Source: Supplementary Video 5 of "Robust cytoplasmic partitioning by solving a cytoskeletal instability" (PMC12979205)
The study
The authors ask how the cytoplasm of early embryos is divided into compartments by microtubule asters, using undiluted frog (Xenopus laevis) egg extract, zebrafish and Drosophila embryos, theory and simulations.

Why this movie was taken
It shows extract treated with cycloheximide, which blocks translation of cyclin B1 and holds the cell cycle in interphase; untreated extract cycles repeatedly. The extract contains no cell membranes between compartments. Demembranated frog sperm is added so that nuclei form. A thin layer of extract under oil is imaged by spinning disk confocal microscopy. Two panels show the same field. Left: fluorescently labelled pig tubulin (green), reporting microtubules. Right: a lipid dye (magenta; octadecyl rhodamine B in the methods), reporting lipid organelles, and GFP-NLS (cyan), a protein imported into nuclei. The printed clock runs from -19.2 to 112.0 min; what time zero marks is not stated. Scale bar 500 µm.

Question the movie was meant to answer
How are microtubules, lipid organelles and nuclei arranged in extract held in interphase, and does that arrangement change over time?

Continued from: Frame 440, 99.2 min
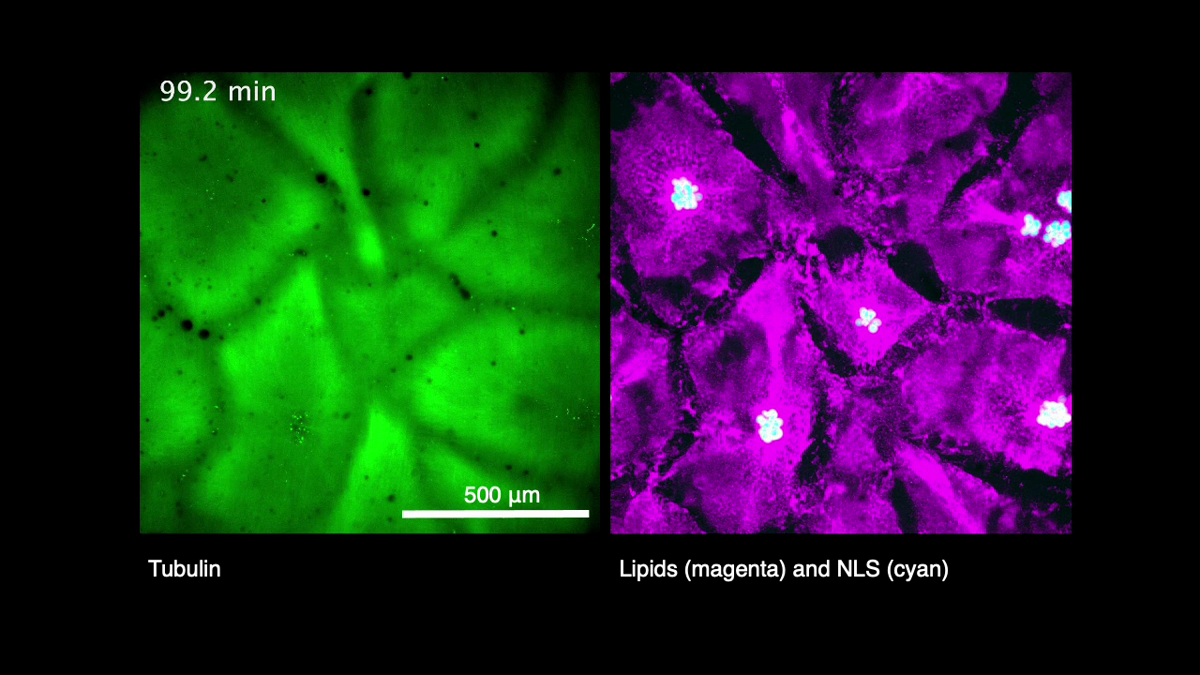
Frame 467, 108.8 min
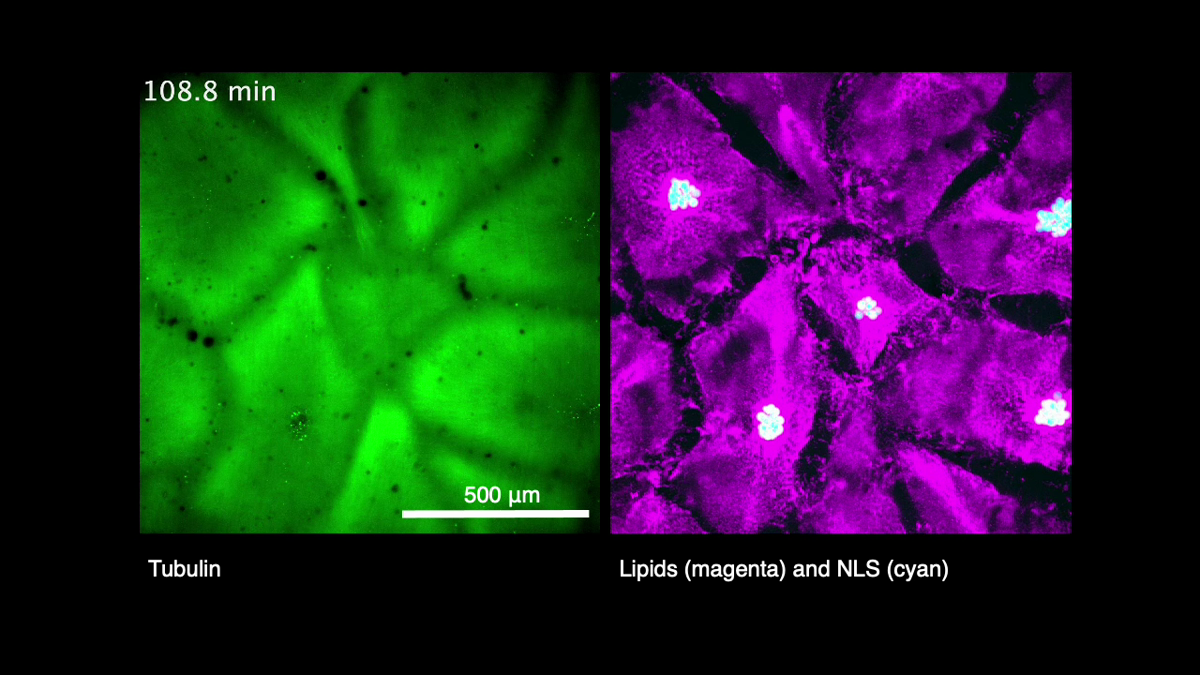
The asters finish the upper-right merger: all three nuclear groups touch by 102.4 min, then pack into one assembly by 108.8 min, partly beyond the field edge. This supports mutual pulling toward a shared centre, probably by dynein. The travelling group's lipid tail still trails, so organelles again arrive later than nuclei, which remain distinct and keep their GFP-NLS.

The central aster, which had been creeping upward at only about 1 µm/min, now speeds up: its nuclei shift about 30 µm upward, mostly after 102.4 min, and gather into a tighter rosette. Its lipid edge also advances into the rounded gap above, leaving a thin arc, while its lower-right border widens and clears. That gap had coincided with the tip of a tubulin-rich tongue, which fades over the same interval to a few thin fibres. Those microtubules probably depolymerized or withdrew after the cluster above left, perhaps releasing space for the central aster. Elsewhere, the wide gaps mostly persist, so remaining compartments are fewer and more stable, but not fixed.

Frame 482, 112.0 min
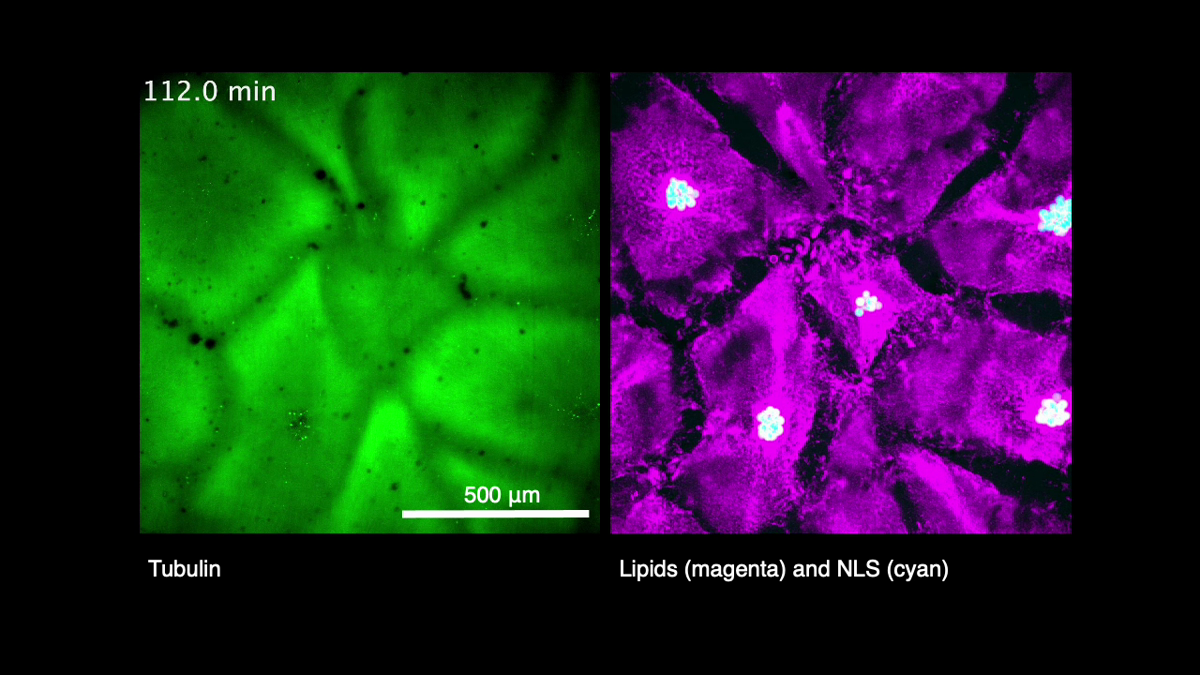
The central aster keeps creeping into the space above it, while the other large asters nearly hold still. Its nuclei move up another 10–15 µm (about 4 µm/min), less compactly than before, with one trailing at the lower left. Its organelles spread ahead as coarse clumps and strands that break up the remaining lipid-poor arc. The last thin tubulin fibres at the neighbouring tongue's tip are now almost gone, which fits microtubule loss there easing resistance to the central aster. Dynein pulling toward the upper neighbours could also explain the advance.

The movie ends with five nuclear clusters in view, where about a hundred separate arrays began, although some clusters left the field. Nuclei have retained GFP-NLS, with no visible mitotic reset. Prolonged interphase therefore did not preserve the initial partition: asters coarsened it, generally moving nuclei before organelles. Without a cycling control here, this movie alone cannot show whether regular mitosis would have prevented this.

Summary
Frog egg extract builds compartments without membranes: microtubule asters claim territory, and motors, probably dynein, position organelles and nuclei within it. At -19.2 min, tubulin formed about a hundred compact arrays amid dispersed lipids. By about -12.8 min the arrays had expanded and met, and tubulin-poor seams separated them. Lipids then gathered inward, and GFP-NLS import appeared faintly at -9.6 min and clearly by -6.4 min. Between 0 and about 13–19 min, lipid-poor gaps widened to 30–45 µm while most tubulin seams faded, so microtubule borders were failing just as organelle borders looked sharpest.

From about 16 min, neighbouring territories began to merge. Nuclei crossed borders at 22–29 min where the tubulin seam had already gone, gathered into rosettes by 35–48 min, and then moved as clusters, one covering about 300 µm between 57.6 and 86.4 min. Lipid streams often trailed behind. Separate nuclear groups in view fell from about 70 at 9.6 min to about 20 at 41.6 min and five at 112 min, though several left the field. Nuclei stayed distinct and kept their GFP-NLS, consistent with continuous interphase. Pulling along shared microtubules fits the converging movements, but motors and forces were not observed.

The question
The movie answers this clearly for nuclei and lipid organelles, and partly for microtubules. The arrangement changes throughout interphase. Asters first partition the cytoplasm (-9.6 to 12.8 min), with lipids and nuclei inside domains bounded by lipid-poor gaps. The partition then coarsens: border crossings (22.4–28.8 min), merged clusters (41.6–48.0 min), long-range convergence (60.8–86.4 min), and fewer, larger, irregular territories by 112.0 min. Some gaps persist for long periods, so coarsening is uneven. Tubulin borders blur and reform without always matching lipid borders, and individual microtubules are rarely resolved.

The movie alone does not establish the mechanism, or whether cycling would prevent coarsening. The same study's companion movies help. With dynein inhibited, tubulin territories still merge while lipids form little or no halo, so dynein probably moves organelles, and perhaps nuclei, but is not needed for asters to invade each other. Cycling extract keeps separate lipid islands through repeated divisions, which fits mitosis resetting the pattern before invasion goes far.

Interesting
Nuclei often move before their organelles: the left-of-centre cluster left a bright lipid body behind at 60.8 min, and a lipid stream followed by 76.8 min. Nuclei or centrosomes may be pulled more strongly than organelles. I am confident of the lag, less so of the cause. Centrosome labelling, dynein inhibition and lipid flow tracking would test it.

Lipid-poor does not mean microtubule-poor. The wide gap above the central domain overlapped, and by 83–96 min enclosed, one of the brightest tubulin patches in view, then filled with organelles as that patch faded by 108.8 min. A crescent below the central domain likewise lost its tubulin at 90–96 min, and a wedge near the lower edge is prominent at 112 min without visible nuclei. These may be microtubules left by departed centrosomes, or parts of asters centred outside the field. Confidence in the mismatch is high, in the origin moderate; EB1 comets and a wider field would show polarity and origin.

Small tubulin puncta are enriched near nuclei from about 0 min, several times more than expected by chance, and some travel within clusters, including the one that left the rounded domain. They could be centrosomes or aggregates carried inward. Confidence is moderate; γ-tubulin labelling and inert tracer particles could distinguish these.

